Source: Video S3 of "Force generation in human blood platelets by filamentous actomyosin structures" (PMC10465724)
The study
The authors put purified human platelets from healthy donors on soft elastic gels, activate them with thrombin, and film the actin of single platelets together with fluorescent beads in the gel. Bead displacements are used to calculate the traction forces a platelet exerts on its substrate (traction force microscopy).

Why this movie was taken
It is the raw bead channel for one example platelet; companion movies show its actin and the calculated force map. Green spots are 40 nm yellow-green fluorescent beads in a fibrinogen-coated polyacrylamide gel (stiffness 34 kPa). The platelet carries a far-red actin dye (SiR-actin), which is not shown here, so neither its outline nor its position is marked. Single panel, epifluorescence, 60× water objective, 37 °C. One frame every 7.5 s; printed clock (mm:ss) from 00:00 to 32:15. What event the clock's zero marks is not stated for this movie, nor is the thrombin dose for this cell. Scale bar 5 µm.

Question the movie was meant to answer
Do the beads change position over time, and if so where in the field, when, in which direction and how far?

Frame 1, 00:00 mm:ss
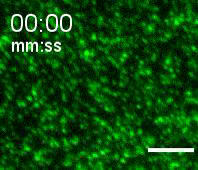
The platelet pulls on its surroundings with an actin–myosin machine, and here the gel beneath it acts as the force sensor. In known platelet biology, thrombin cleaves PAR receptors, calcium rises, and Rho signalling promotes phosphorylation of the myosin light chain. The integrin αIIbβ3 switches to its high-affinity state and binds fibrinogen outside, while talin and its partners couple it to actin inside. Non-muscle myosin IIA then pulls actin inward, the action that lets platelets tighten a clot. On this fibrinogen-coated 34 kPa gel, such a pull should drag the embedded beads toward the cell, and the gel should spring back wherever the pull eases. Bead displacement therefore reports local gel deformation, from which traction is calculated.

At clock zero the gel carries a dense, uneven scatter of beads across a field about 20 µm wide, enough to hold a whole spread platelet, which in other work usually measures several micrometres. The platelet itself is unlabelled in this channel, and the brighter patches are probably bead clusters rather than cell structures. One frame cannot show whether the gel is relaxed or already under tension, nor whether the platelet has attached, so this pattern is only a starting point for comparing later positions.

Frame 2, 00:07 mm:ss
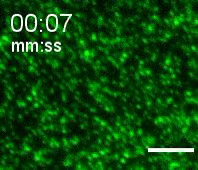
The gel shows no new deformation over these 7.5 s, so any platelet on it has not measurably changed its net pull. The brightest bead clusters and their fainter neighbours keep the same positions and spacing, with no group converging on a common point. Only the brightness of dim beads flickers, which is within camera noise.

A steady bead pattern reports unchanged force, not zero force. The platelet may not yet have engaged the fibrinogen through αIIbβ3, or its myosin may already be holding a constant tension. These two frames cannot separate the two. Pulls that shift beads by less than roughly 0.1 µm would also be missed by eye, which matters because a 34 kPa gel yields little to weak forces. The stillness also shows that stage drift is negligible over this interval, so the two frames together make a sound reference for later displacement.

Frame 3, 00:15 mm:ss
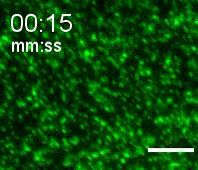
The gel again holds its shape, so any platelet on it has not measurably changed its net pull during the first 15 s. The brightest bead cluster and its dimmer neighbours keep their spacing, and no group of beads shifts toward a shared centre. The small differences among faint beads are no larger than the flicker seen between the first two frames.

A second quiet interval makes a fast contraction starting in this window unlikely, at least one large enough to see by eye. It still does not tell an unengaged platelet from one whose myosin already holds steady tension. In other work, platelet force builds over minutes after contact with fibrinogen, so 15 s may simply be too short for a visible rise.

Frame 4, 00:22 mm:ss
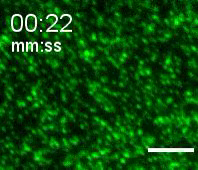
The gel still shows no visible deformation, so any platelet on it has not measurably changed its net pull over the first 22 s. The brightest bead cluster and its neighbours keep their positions and spacing even where the two frames differ most, and the dim beads vary only in brightness, without a shared direction.

Three quiet intervals in a row also argue against a slow, steady contraction large enough to add up to a visible shift within this window. Smaller pulls remain possible: on a 34 kPa gel, a few early αIIbβ3–fibrinogen contacts carrying little myosin tension would probably move beads less than the eye can resolve. The bead channel therefore still cannot separate a platelet that has not yet engaged from one pulling weakly or holding constant tension.

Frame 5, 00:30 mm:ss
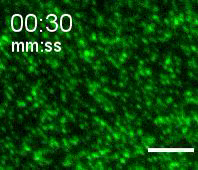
The gel still shows no visible deformation at 30 s, so the platelet's net pull on it has not measurably changed. The brightest bead cluster and its two nearest bright neighbours keep their spacing, and beads elsewhere hold their places. Only the dim beads change, and they vary in brightness with no shared direction.

Polyacrylamide is nearly elastic, so the gel should follow a change in platelet force almost at once, and the stillness is unlikely to be a lag in the sensor. The delay, if there is one, would lie in the cell: αIIbβ3 bonds to fibrinogen must form and link to actin before myosin IIA can load the gel. A platelet already holding constant tension would look the same, and the beads still cannot tell these states apart.

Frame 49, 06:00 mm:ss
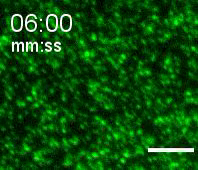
The platelet has begun to pull on the gel, and it does so from three sides. Beads stay within about 0.02 µm of their places until roughly 4:00, then three groups start inward within about a minute of one another. By 6:00 each has moved about 0.1–0.2 µm toward a common mid-field region. One group includes the bead pair about 4 µm from the brightest cluster, the second lies about 6 µm across from that pair, and the third lies on the remaining side, about 2–3 µm from the cluster. The brightest cluster itself moves less than 0.1 µm, and edge beads hold once a slight common drift is allowed for, so this is local deformation.

The likely cause is myosin IIA pulling actin against αIIbβ3–fibrinogen contacts gathered at three places, as if the cell had three loaded corners; its outline is not shown here. On 34 kPa gel, such a displacement over about a micrometre implies roughly a few nanonewtons per site, plausible for one platelet. Tension is not yet held: at 6:00 the beads are moving inward at about 0.07 µm per minute, a pace too slow to notice over a few frames. The brightness over the central region also begins to rise, probably because the converging gel crowds its beads together.

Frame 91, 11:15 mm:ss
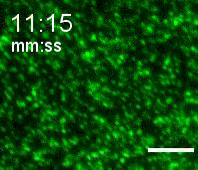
The platelet has tightened its grip strongly between 6:00 and 11:15, because beads on three sides of the mid-field have moved further toward the same region. The bead pair beside the brightest cluster now sits about 0.3 µm from its starting place, while the group across from it and the group on the third side have each reached about 0.4 µm. The brightest cluster, which lies between two of these sites, has moved only a little over 0.1 µm, and clusters near the field edges keep their places. Stage drift cannot produce movements that converge from three directions, so this makes a contractile centre among these beads very likely.

Myosin IIA is probably adding tension through more, or better-coupled, αIIbβ3–fibrinogen contacts. The rise is already slowing, from about 0.07 µm per minute in the first part of this interval to about 0.03 by its end, as expected if the stretched gel resists more while the cell's pulling capacity fills up. The last 30 s show no clear step, but at this pace beads would move less than 0.02 µm in that time, so quiet seconds cannot distinguish a plateau from a gradual build-up.

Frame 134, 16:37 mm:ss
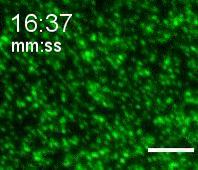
The platelet has kept adding tension from 11:15 to 16:37, but far more slowly than before. The three bead groups have each crept another 0.05–0.1 µm toward the shared centre, an increase of roughly a fifth, while clusters near the field edges hold. The brightest cluster, between two of the pulling sites, has stopped advancing. No group springs back, so the gel has not visibly relaxed.

A step this small is easy to mistake for a hold, but the creep has the same inward direction at all three sites, so it is unlikely to be drift. Force is therefore approaching a ceiling rather than sitting at one: myosin IIA probably nears a balance with the gel's elastic resistance, while αIIbβ3–fibrinogen bonds turn over or strengthen under load. A slow relaxation of the gel under a constant pull could give some of the same creep, and with the cell outline not shown, bead positions alone cannot rule it out.

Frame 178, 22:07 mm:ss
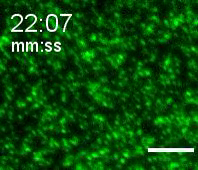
The platelet's pull on the gel is levelling off but still creeps upward from 16:37 to 22:07. The three inward-moving bead groups gain about 0.04–0.05 µm each, roughly a tenth of what they had, while the brightest cluster and the clusters near the field edges stay put. By now the gel under the three sites has moved about 0.4–0.6 µm toward the common centre. Dim beads look softer across the field, probably from slight defocus, since the overall bead brightness does not fall as bleaching would make it.

The lack of recoil is informative: an elastic gel should have sprung back had the platelet detached or lost most of its tension. Sustained load probably needs continued myosin IIA activity and αIIbβ3–fibrinogen contacts that hold or are replaced as they break. In a clot, such persistence would help keep fibrin taut. The bead channel cannot show whether the actin rearranges as the load approaches its limit.

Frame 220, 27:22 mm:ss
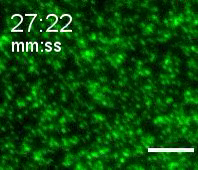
The platelet's net pull comes close to a plateau between 22:07 and 27:22. The three bead groups advance only about 0.02–0.05 µm more, most of it early in the interval, and none recoils. The whole field shifts together by a few hundredths of a micrometre, which is slow stage drift and says nothing about force. The beads also blur in mid-interval and then sharpen again, so part of the small remaining change could be focus.

In known platelet biology, Rho kinase restrains myosin phosphatase, so myosin light chains can stay phosphorylated after the first calcium rise fades. That could keep myosin IIA loading the αIIbβ3–fibrinogen contacts here, although crosslinked actin might hold some of the tension passively. Bead positions alone cannot separate the two. The still gel of the first minutes gives a reference for the rise, but not proof of a fully relaxed gel, so the absolute force remains uncertain.

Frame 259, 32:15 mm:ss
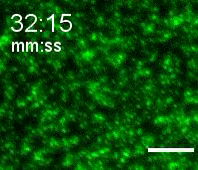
The platelet holds its net pull nearly constant from 27:22 to 32:15, the end of the movie. The three bead groups keep their inward positions to within about 0.02 µm on average, after allowing for a small common drift, and clusters near the field edges stay where they were. The brightest cluster does not advance either; it lies about 0.1 µm inward of its start. The beads look softer again at the end, which is probably focus.

The gel never visibly recoils, so there is no sign that the αIIbβ3–fibrinogen contacts let go or that myosin IIA tension collapsed. Overall, the beads report a quiet start, a rise from about 4:00, and a gradually slowing pull that brings the three sites about 0.4–0.7 µm inward, with roughly two thirds of it done by 11:15 and a near-hold over the last several minutes. The movie shows no release to a relaxed gel that would confirm the held force.

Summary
Thrombin signalling leads platelet myosin IIA to pull on actin, and αIIbβ3 transmits the pull to fibrinogen; this is known from other work. Here only beads in the elastic gel report it.

The gel stays still, to within about 0.02 µm, until roughly 4:00. Three bead groups around a mid-field centre then move inward almost together, fastest between about 4:30 and 8:00 at some 0.07 µm per minute. They slow steadily: about a quarter of the final movement is done by 6:00, two thirds by 11:15, over four fifths by 16:37 and over nine tenths by 22:07. The last several minutes are a near-hold. A platelet with three loaded corners, each about 3–4.5 µm from the centre, best explains this, because edge beads barely move.

The force is probably tens of nanonewtons in all; single platelets on fibrinogen are reported at about 15–35 nN (PMC5882949). No recoil appears, so the platelet probably keeps its load to the end.

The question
The beads do move. Relative to 0:00, the bead pair about 4 µm from the brightest cluster ends about 0.4 µm inward. The group about 6 µm across from that pair ends about 0.6 µm inward. A third group, on the remaining side, ends about 0.6–0.7 µm inward; this is the least certain value because its beads blur and lie beside the printed clock. All three move toward one shared centre. The brightest cluster, lying between two of the sites, moves only about 0.1 µm. Edge clusters hold after a common drift of less than about 0.1 µm is removed. Onset is near 4:00 on this clock. Total deformation still needs a relaxed reference gel, though the still opening minutes make a useful one.

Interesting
1. The pull is concentrated at three sites rather than spread evenly round the cell. The companion force map shows three hotspots at matching places, at the corners of a triangular cell outline, which suggests clustered αIIbβ3 adhesions there. High confidence in three sites, low in their molecular make-up. Its force rises from about 1:00 on its own clock, some three to four minutes earlier than the beads do here, so the two clocks may not share a zero. Align the raw files, and label αIIbβ3, talin or vinculin.

2. The three sites start within about a minute of one another but end unequal: the pair's side levels off at a smaller displacement than the other two. Local adhesion number, or force balance with unequal lever arms, could explain it. Moderate confidence. The gel also stays deformed, by ongoing myosin activity or by crosslinked actin holding tension passively. Add a Rho kinase inhibitor or photostable blebbistatin late, then detach the platelet to obtain the relaxed gel.

3. Bead brightness over the central region rises by about 5–13% as the pull begins, relative to the field edge, and individual beads there become harder to separate. The gel is probably squeezed together in the plane as its three sides converge. Vertical bending by the platelet is an alternative. Low to moderate confidence; field-wide blur that comes and goes after about 17 minutes is focus, and bleaching is unlikely because overall brightness does not fall. Confocal stacks with three-dimensional traction analysis, and a cell-free field as control, would test this.

